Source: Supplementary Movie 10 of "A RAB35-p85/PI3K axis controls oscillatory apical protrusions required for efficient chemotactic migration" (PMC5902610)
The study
The authors change the level of RAB35, a small GTPase, in cultured cells and examine actin-rich surface protrusions, cell migration and invasion on flat surfaces, along lines and in 3D gels.

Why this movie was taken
It belongs to the tests of migration along one-dimensional tracks, meant to mimic movement along single matrix fibres in tissue. Cells are on fibronectin-coated fibres suspended above the surface. The movie opens with a drawn scheme titled "Suspended nanofibres", showing cells on fibres strung between two supports; this is not data. The live part is greyscale with no colour marker stated (probably phase contrast). Two panels are stacked: top, shCtrl (control short hairpin RNA); bottom, shRab35 (Rab35 silenced by short hairpin RNA). The cells are most likely mouse embryonic fibroblasts, but the text does not say so for this movie. A printed clock reads 05:51 in the last usable frame; its units are not stated (perhaps hours:minutes). Frame interval and scale are not given.

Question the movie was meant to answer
How do control and RAB35-silenced cells behave on suspended fibres over time, in shape, protrusions and position?

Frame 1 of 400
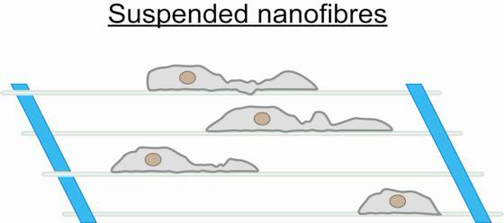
Fibroblast-like cells (probably mouse embryonic fibroblasts) are about to be followed on fibronectin-coated fibres, a stand-in for crawling along single matrix fibres in tissue. In such cells, integrins grip fibronectin and link it to actin. Actin polymerisation, driven largely by Rac and Cdc42 signalling, pushes the front out, while myosin II contraction pulls the nucleus and rear along. A suspended fibre confines adhesion to a narrow track, so a cell can advance or reverse but can hardly spread sideways, and much of its surface is free to ruffle or bulge without touching a substrate.

RAB35 works at the plasma membrane and endosomes. In other work it affects cargo recycling, phosphoinositides and actin regulators, so its loss could alter protrusion, adhesion turnover or polarity. Comparing shCtrl with shRab35 asks which of these matters on a one-dimensional track.

No living cell is visible yet, as this frame is a drawing. It depicts cells lying along separate fibres strung between two supports, three with a nucleated body joined through a thinner, uneven stretch to a second swelling, and one compact. Those shapes suggest elongated cells with protrusions off the fibre, but they are the authors' illustration and say nothing yet about either genotype.

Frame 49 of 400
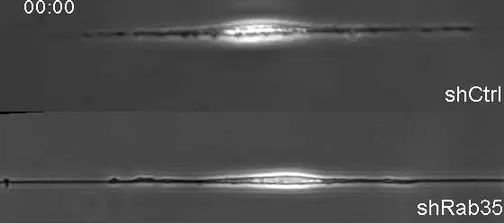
Both fibroblasts are already attached and stretched along their fibres when recording starts at 00:00, each with a single spindle-shaped body tapering in both directions. That shape is what a narrow track would produce: integrins can grip only along the fibre, so the actin and microtubule cytoskeleton probably aligns with it and tension draws the cell out between its ends. The bright halo, a phase effect, marks the thick middle of each cell, where the nucleus probably sits.

Neither cell shows an obvious front. The control body looks thicker, and the dark line running from it is rough and beaded. The RAB35-silenced cell is slimmer, with small swellings on the line to either side that could be thin processes, membrane ruffles or material on the fibre. With one cell per condition and a single time point, these differences cannot be assigned to RAB35 loss. Neither cell has the two-swelling form drawn in the scheme.

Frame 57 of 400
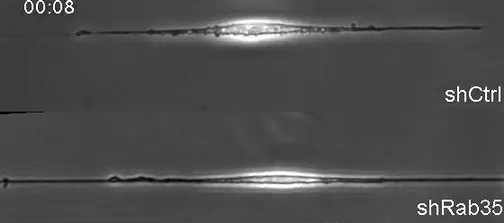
Both fibroblasts stay where they are and remodel their surfaces, with no net migration yet. In the RAB35-silenced cell, the swelling on one process drifts toward the body and flattens into a longer taper by about 00:05. This suggests a membrane ruffle or cytoplasmic bulge carried inward, probably by retrograde actin flow or membrane tension, rather than debris on the fibre. The two swellings on the opposite side barely move, so they could be a stably anchored process or attached material.

The control cell's processes carry small knobs that change from frame to frame, consistent with short-lived ruffles or blebs where membrane is free of the fibre. Both its tips appear to end slightly farther out, the one farther from the nucleus-bearing body after a brief withdrawal. This would fit balanced protrusion at two competing ends, but focus sharpens around 00:07, so the extension and finer knobs are uncertain. Neither cell has committed to a front.

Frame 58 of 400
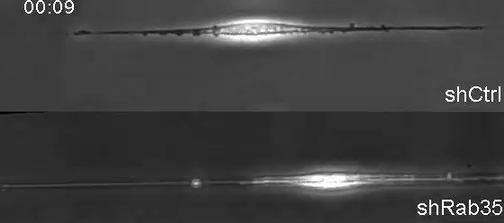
The control fibroblast keeps remodelling its surface without moving its body. Between 00:08 and 00:09 the small knobs on both processes rearrange again while the thick, nucleus-bearing middle stays put, which fits short-lived ruffles or blebs on a cell still held by adhesions at both ends. Its two tips lie only marginally farther out, too little to call a new front.

The RAB35-silenced cell's apparent jump along the fibre is not migration. Its body had hardly moved over the preceding frames, yet in one step it lies about two-thirds of a body length farther from the field edge, both paired swellings are gone, a round bright bead sits on the fibre, and background and fibre contrast change together. A small tag on the fibre still lies at the field edge, so a refocus and stage shift alone would not explain the jump. A cut to another recording, perhaps of a different cell, fits best. The bead is therefore not evidence of retraction or blebbing, and whatever cell is now shown must be tracked afresh.

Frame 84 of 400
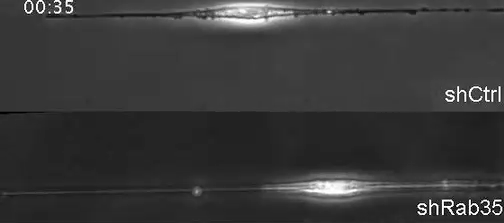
The control fibroblast is lengthening in both directions without moving its body. From 00:09 to 00:35 both tips advance in small steps, one leaving the field by the end, while the nucleus-bearing middle barely shifts. Actin polymerisation probably pushes each end forward as new integrin adhesions hold it, so opposing pulls cancel on the body. This strengthens the earlier hint of two competing ends. Knobs keep rearranging along both processes, so the surface remains active as the cell extends.

The RAB35-silenced cell also stays in place: its body keeps nearly the same distance from the bead, which is a useful landmark and probably material fixed to the fibre. Its thick taper facing the bead gradually shortens toward the body up to about 00:31. That could be actomyosin contraction or cytoplasm draining from a process whose thin tip remains attached. The opposite process still reaches out of view, with a flickering node, so whether this side is becoming the rear is undecided.

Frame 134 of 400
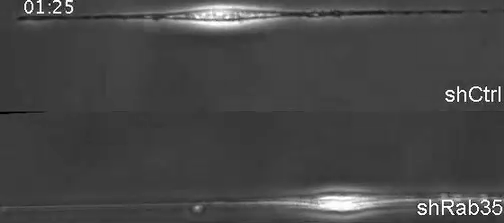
The control fibroblast is becoming polarised, and its body moves before its front does. From about 00:36 to 01:08 the nucleus-bearing middle glides roughly a quarter of a body length toward the tip nearer to it, while that tip only fluctuates in place. The tip then makes a clear advance between 01:08 and 01:17, and the body keeps gliding the same way to 01:25. The opposite process, which had left the field, now seems to end just inside it, suggesting slight withdrawal. Probably, adhesions already made at the favoured end let actomyosin pull the nucleus toward it before new protrusion follows. This panel lacks a fixed landmark, so some drift could contribute, but knobs and processes change relative to the body.

The RAB35-silenced cell stays almost level with the bead, and any movement away is marginal. Its process facing the bead seems to grow back as a thin line toward it, clearest after 01:08, weakening the idea that this side was becoming the rear. Defocus increases, however, so regrowth and the loss of body detail are uncertain.

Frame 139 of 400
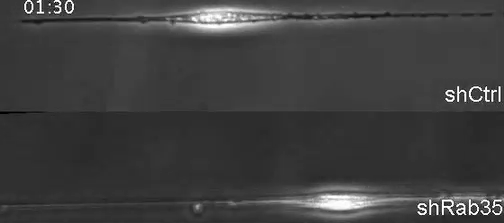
The control fibroblast keeps creeping while its front holds. Between 01:25 and 01:30 its nucleus-bearing middle moves on by about a twentieth of a body length, close to its earlier average pace, but the tip that had been leading does not advance further. Both tips move no more than they flicker from frame to frame. The body is therefore closing slightly on a stationary front, as expected if contraction continues between bouts of protrusion. Its surface remains active, with knobs reshuffling along both processes and small ones standing out between the body and the leading tip by 01:30. These are probably short-lived ruffles or blebs.

The RAB35-silenced cell also keeps its body almost fixed relative to the bead. On the process facing the bead, a small bright swelling appears at 01:29 and lies slightly nearer the bead at 01:30. It could be a ruffle or a pulse of cytoplasm moving outward, which would support cell membrane occupying this side, as the suspected regrowth implied. Two time points cannot exclude a focus change, and they do not establish a new front.

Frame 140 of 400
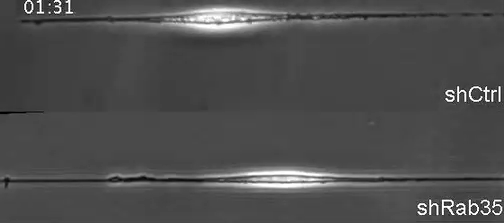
The control fibroblast shows no resolvable travel in this single step. From 01:30 to 01:31 its nucleus-bearing middle and nearer tip hold position while knobs reshuffle along both processes, as expected of brief ruffles or blebs on an adherent cell. The farther process reaches the field edge again, but this is within its earlier flicker and does not show a new front.

The silenced panel returns to the cell shown at 00:00–00:08. The dark fibre, its tag at the field edge, the two adjacent swellings on one process and the slim spindle between long tapers all reappear almost exactly where they lay at 00:08, and the bead is gone. The footage from 00:09 to 01:30 was therefore probably inserted from another recording, or from another time, and its bead-side process and 01:29 swelling should not be attributed to this cell's sequence. The resemblance to 00:08 is as close as between frames only several minutes apart. Either this cell was nearly static throughout, or little time really passed for it. Neither break shows migration.

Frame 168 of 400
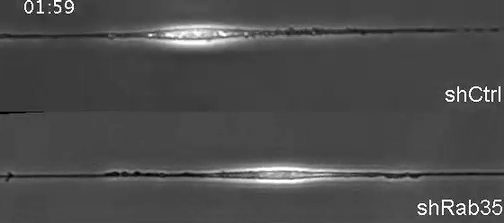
The control fibroblast resumes directional migration after a stall lasting to about 01:36. The tip nearer its body then advances steadily and leaves the field by about 01:54, and the nucleus-bearing middle follows in the same direction over a somewhat shorter distance. The body trails while the far process stays long, as expected if front protrusion and new adhesions lead, myosin tension hauls the nucleus, and the rear releases slowly. Knobs keep reshuffling, especially along the trailing process.

The RAB35-silenced cell barely travels relative to a mark fixed on its fibre, but both its processes are active. The two adjacent thickenings break into a chain of small beads whose outer edge retreats slightly, then recovers. On the opposite process a swelling appears by 01:36, persists, and becomes a longer double thickening by 01:54. Such reshaping favours membrane ruffles or cytoplasmic pockets over attached material. Probably two competing ends hold the body in place, much as the control did earlier, so the contrast cannot yet be assigned to RAB35.

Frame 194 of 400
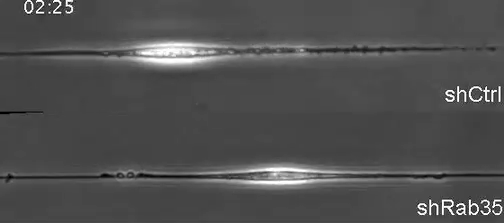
The control fibroblast keeps migrating in the direction it chose: its nucleus-bearing body glides stepwise toward the end beyond the field from 01:59 to 02:25, while the trailing process stays long and thin, still reaching the field edge. The rear adhesions probably hold while actomyosin hauls the nucleus forward, so the rear stretches rather than retracting. The whole fibre also shifts sideways, so part of the travel could be drift. Knobs along the trailing process keep reshuffling.

The RAB35-silenced body does not advance relative to the mark on its fibre, but its two ends behave differently. On one process the bead chain rounds into a clear ring by about 02:03 and a second by 02:16, and both persist and grow slightly. They could be blebs or fluid-filled vacuoles, and their persistence argues against brief ruffles. On the opposite process, the thickening creeps away from the body, suggesting slow protrusion. The nucleus has not followed, so this outward activity is not yet migration.

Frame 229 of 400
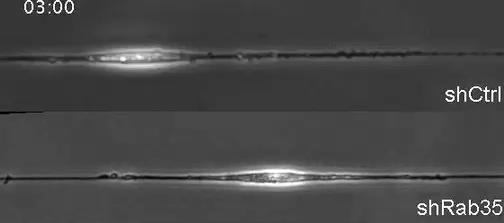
The control fibroblast keeps migrating persistently: its nucleus-bearing body glides on in the same direction from 02:25 to 03:00, in small, even steps. The thicker part of the trailing process appears to withdraw slightly by about 02:37, then stays put while the body moves on, leaving a thin beaded strand behind it. The rear is probably letting go in steps, as some adhesions detach and others hold against myosin tension. This mismatch between body and rear argues against drift alone. Knobs keep reshuffling on both processes, with a larger cluster flaring briefly at 02:37.

The RAB35-silenced body stays level with its fibre mark but is becoming more compact: its bright spindle is about a quarter shorter than at 01:59, as if tension on its tapers were shifting or cytoplasm were gathering around the nucleus. Its paired rings persist to about 02:42, then shrink and flatten, leaving one rounded bulge nearer the outer edge by 03:00. Such labile swellings fit blebs or emptying vacuoles. The opposite thickening stops creeping outward and thins. Its surface therefore remains active without producing travel, though one cell cannot show that RAB35 loss is the cause.

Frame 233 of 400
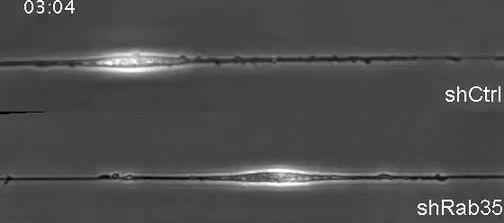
The control fibroblast does not pause: from 03:00 to 03:04 its nucleus-bearing body moves on by about a fifteenth of a body length, the same pace as over the preceding half hour of clock time, while the whole fibre also drifts slightly sideways. Its trailing process is still remodelling. Knobs reshuffle at every step, and by 03:04 dark ones stand nearer the field edge, on what had looked like a thin strand. Membrane or cytoplasm may be moving back out along that strand, which would mean the rear is still living process rather than bare fibre. However, knobs flicker this fast anyway, so a reversal of polarity cannot be claimed.

The RAB35-silenced cell's body stays level with its fibre mark. Beside the surviving rounded bulge, the flattened neighbour opens slightly into a ring again, which favours a refillable bleb or vacuole over debris. On the opposite process, a small swelling emerges between body and outer thickening by 03:03 and persists at 03:04, lying slightly farther out, probably a new ruffle or pocket of cytoplasm. Its surface is active without travel, whereas the control keeps moving.

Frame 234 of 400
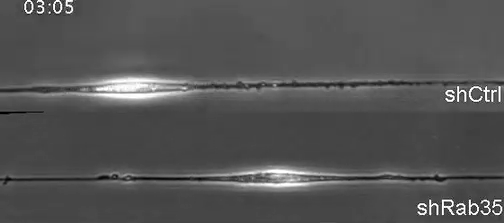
The control fibroblast shows no migration that can be resolved in this single step. Its fibre, body and both processes move sideways together between 03:04 and 03:05, a direction the cell cannot crawl on its track, so a stage shift or slack in the fibre is the likely cause. Any displacement along the fibre is small and cannot be separated from that shift. The cell remains a taut spindle with a long beaded rear, so adhesions probably still hold both ends. A small rounded bump on the flank of the body disappears, and knobs rearrange along the trailing process, consistent with short-lived blebs or ruffles. The distinct dark knobs near the field edge are now finer and less prominent, which weakens the earlier suggestion that material was moving back out along the rear strand.

The RAB35-silenced cell is essentially unchanged: its body stays level with the fibre mark, and the rounded bulge, its ring-like neighbour and the newer swelling on the opposite process all persist.

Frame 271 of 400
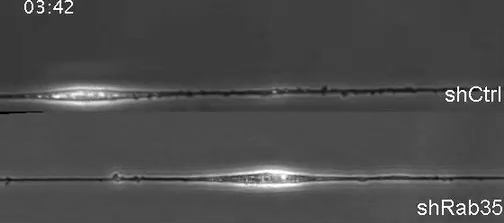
The control fibroblast keeps migrating persistently, stretching its rear as it goes. From 03:05 to 03:42 its nucleus-bearing body glides about two-thirds of a body length in the same direction, while a small bright spot on the trailing strand stays put. This spot acts as a local landmark, so along-fibre drift, left open earlier, cannot explain the travel. The strand remains long and knobbed with no clear retraction, so rear adhesions probably hold while actomyosin pulls the nucleus forward. Dark knobs come and go where the body tapers, at 03:24, 03:30 and 03:36, probably separate brief ruffles or blebs.

The RAB35-silenced body begins to creep toward its fibre mark, by roughly a tenth of a body length. After 03:17 the outer edge of its bead chain draws inward and the chain compacts, suggesting slow retraction of that process. On the opposite process, the newer swelling runs outward, passes the outer thickening and reaches the far tip by 03:15. From 03:20 thickenings appear at positions successively nearer the body, fading by about 03:30. This fits a ruffle or cytoplasmic pulse that travels out and back several times faster than either body moves, and wins no lasting advance.

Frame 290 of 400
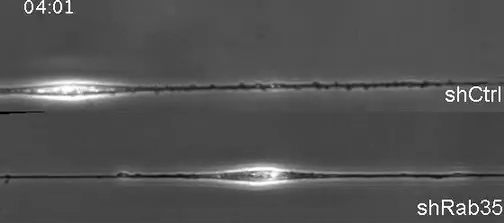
The control fibroblast keeps migrating in its chosen direction, with its front beyond the field and its rear still drawn out. From 03:42 to 04:01 the nucleus-bearing body glides farther from the bright spot on the trailing strand, slowly at first and then more clearly after 03:52. The strand stays long and knobbed, so rear adhesions probably still resist actomyosin pulling the nucleus forward. Small bumps appear on the flanks of the body between 03:52 and 03:58 and are gone by 04:01, probably brief blebs or ruffles.

The RAB35-silenced cell shortens toward its bead-chain side from both directions. The rounded bulge flattens from about 03:48 and its outer edge creeps away from the fibre mark toward the body, while the body moves the other way, toward the mark, by more than half the distance the control covers in the same interval. Contraction drawing the two together would explain this. It is the silenced body's clearest travel so far, so the cell is not simply stalled. On the opposite process, low thickenings appear progressively farther out, perhaps another outward ruffle or cytoplasmic pulse, but the body moves away from them.

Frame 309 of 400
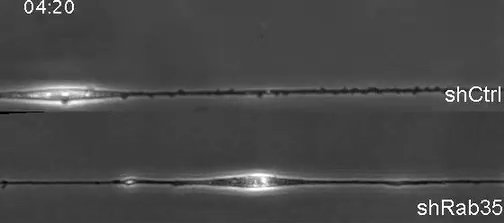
The control fibroblast pauses. Its nucleus-bearing body stands still from 04:01 to about 04:11, then creeps on slowly to 04:20, so its gap to the bright spot on the trailing strand barely grows. The strand stays long, so rear adhesions probably still balance the pull from the front. Small bumps keep coming and going on the body's flank, one distinct by 04:20, and knobs reshuffle along the strand, as expected of brief blebs or ruffles.

The RAB35-silenced body creeps slightly toward its fibre mark, a little more than the fibre itself drifts, and its spindle is clearly shorter than at 03:42. On the far process, the swelling that brightened around 04:04 flattens, and thickenings then lie progressively nearer the body, so the outward pulse suggested earlier has reversed, probably through contraction or retrograde flow. On the mark side a pulse runs the other way: a low swelling leaves the middle of the process at about 04:12, travels outward, and by 04:18 condenses into a bright ring just inside the outer edge, which itself holds roughly steady. Membrane or cytoplasm carried outward therefore probably fed this ring, rather than a bleb inflating on the spot. It wins no lasting advance.

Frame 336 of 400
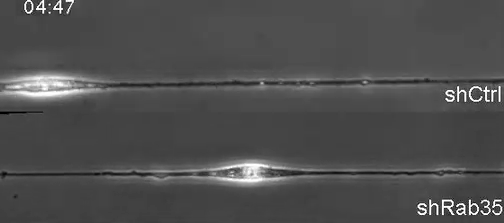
The control fibroblast creeps on slowly after its pause. From 04:20 to 04:47 the gap between its nucleus-bearing body and the bright spot on the trailing strand widens evenly, at roughly a quarter of the pace seen before 03:42, with no sudden pull. The spot also shifts the same way, so the strand may be sliding or the fibre drifting. Knobs reshuffle along the strand until 04:42, but by 04:47 it looks smoother, with small bright beads. Rear ruffles or blebs may have subsided under tension, though a focus change could also hide them. The strand still spans the field, so the rear has not visibly released.

The RAB35-silenced cell strengthens its weak polarisation toward the fibre mark. As the ring on that side fades, a second and larger swelling runs outward from nearer the body, is broadest at 04:24, and reaches the ring's old site by 04:27, where it flattens. The process then extends toward the mark by 04:34 and largely holds. Repeated outward pulses may feed this advance, and the body creeps the same way, mostly after 04:29. On the opposite process, the inner thickening is replaced by one farther out by 04:34, so that end also remains active, probably limiting net travel.

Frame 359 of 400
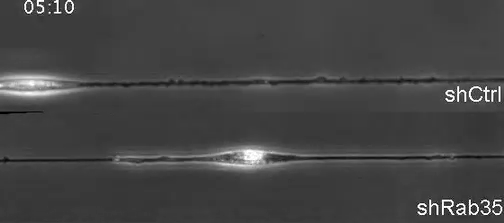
The control fibroblast stalls briefly and then resumes its persistent migration. Its nucleus-bearing body keeps roughly the same distance from the bright spot on the trailing strand until about 04:58, then glides away through 05:10, although the spot fades and is less reliable at the end. Dark knobs return along the strand from 04:58 and are prominent by 05:06. The smoother rear at 04:47 was therefore transient or a focus effect, not lasting loss of activity. The strand still spans the field, so the rear probably remains anchored while actomyosin pulls the nucleus forward.

The RAB35-silenced body stops creeping and stays level with its fibre mark, weakening the suggested polarisation toward it. Its mark-side process is still active: a bulge flattens by 04:55, another stands farther out at 04:58, and a broad swelling lies near the tip by 05:02. This fits ruffles or cytoplasm moving outward, yet the tip only fluctuates without net advance. On the opposite process, paired thickenings persist, so that end probably remains anchored too.

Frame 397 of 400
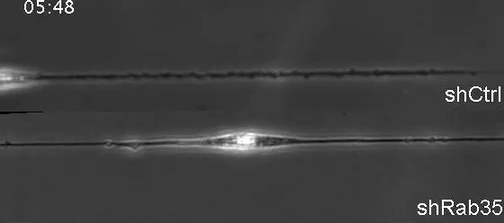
The control fibroblast continues its persistent migration and is now leaving the field. Its nucleus-bearing body holds position until about 05:16, then glides steadily away from the faint bright spot on the trailing strand until only its rear shoulder remains visible. Knobs still reshuffle along the strand, but its dark, beaded part now ends just inside the field with a fainter line beyond. The rear may be starting to release, although the boundary is too indistinct to confirm retraction.

The RAB35-silenced body creeps slowly toward its fibre mark, again by only a small part of the distance the control moves. Its mark-side tip advances by about 05:23. The swelling nearer the body then fades where it stands, while a separate thickening forms near the tip from about 05:25 and is prominent by 05:29, so two local ruffles or pockets are likelier than one travelling pulse. From 05:35 the outer swelling spreads back toward the body, and by 05:42 the thick process has drawn back, leaving a small ring outside it; a bulge then forms beside the ring. On the opposite process, a new inner thickening appears at 05:35 and persists. Protrusion continues at both ends without appreciable travel, but one cell cannot establish a RAB35 effect.

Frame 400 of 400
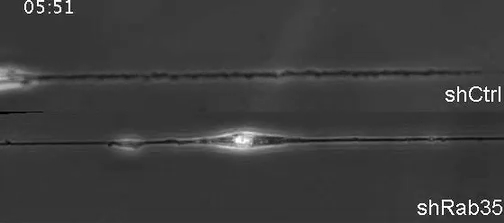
The control fibroblast is almost out of the field, and no further travel can be resolved in so short a step: from 05:48 to 05:51 its visible rear shoulder moves no more than it flickers, and the dark part of its trailing process keeps the same outer limit while knobs reshuffle along it. The possible rear release therefore gains no support, and adhesions probably still hold the strand under tension.

The RAB35-silenced body also stays level with its fibre mark, but its mark-side process reorganises quickly. The bulge broadens outward by 05:50, and by 05:51 the ring beside it is no longer distinct and a single spindle-shaped swelling fills that stretch. Cytoplasm probably refilled the thinned process, or a ruffle spread along it, yet its outer edge gains little ground. A small thickening also develops between swelling and body. On the opposite process, the inner thickening flattens at 05:51 while the outer one persists.

Overall, this control cell travelled persistently, slowing after 04:01, whereas the silenced cell became compact, stayed active at both ends and crept only a fraction as far. One cell each, with breaks in the silenced record, cannot establish a RAB35 effect.

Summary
Integrins anchor these fibroblasts to a narrow fibronectin track; actin probably extends their ends while myosin pulls the nucleus along. Both cells begin as spindles. The control lengthens both ways from 00:09 to 00:35. Its body then glides toward one end before that tip advances (01:08–01:17). After a brief stall near 01:30–01:36 it travels at about one body length per hour, if the clock is hours:minutes. It stands still at 04:01–04:11, moves more slowly afterwards, and has nearly left the field by 05:42. Its long rear stays out, consistent with adhesions holding it under tension, while short-lived knobs reshuffle along it.

The silenced record breaks at 00:09 and 01:31. At 01:31 the fibre tag, paired swellings and body return almost exactly to their 00:08 state, so the footage between was probably inserted from another recording or time. From 01:31 the silenced body creeps toward its fibre mark, mostly after 03:20, and its spindle shortens by about 40%, mainly between 01:59 and 04:20. Swellings and rings form, travel and flatten on both processes, but the mark-side outer edge fluctuates without lasting gain.

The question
The movie answers partly. It describes two cells well: the control migrates persistently, trailing a long, knobbed process, whereas the silenced cell compacts, remodels larger swellings at both processes, and from 03:00 to 04:47 moves about a third as far, each measured against a landmark on its own strand or fibre. Supplementary Movie 11 of the same paper shows another pair on a linear track, in which the control body travels about eight times farther in the first five hours of its clock.

It does not show that RAB35 loss causes these differences. There is one cell per condition here, no rescue, and foreign or misplaced footage in the silenced record. The control's front is hidden after about 01:54, and clock units and scale are unstated.

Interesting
First, the silenced cell's swellings can travel. One runs out along a process by 03:15 and material returns by 03:30; two run outward on the other side (04:12–04:18, 04:20–04:27), the first condensing into a ring. They move about five times faster than the control body. I am fairly sure of the travel, unsure whether they are ruffles, cytoplasmic pulses, macropinosomes or membrane coiling round the fibre, which occurs at protrusion tips in other cells (PMC9982589). Membrane and actin markers, fluid dextran uptake and RAB35 rescue would test this.

Second, the silenced body shortens and creeps toward a process whose outer edge gains nothing overall. Contraction may gather cytoplasm without productive protrusion. The shortening is clear, the cause a guess. Nuclear and adhesion markers, with myosin inhibition, could show whether pulling or adhesion limits travel.

Third, the control glides with only brief stalls and its rear never visibly snaps in, unlike the stick-slip, slingshot rear reported for glioblastoma cells on suspended fibres (PMC9982589). Slow adhesion release could make its travel smooth. Imaging paxillin, measuring fibre deflection and cutting the rear by laser would reveal whether it restrains the body.

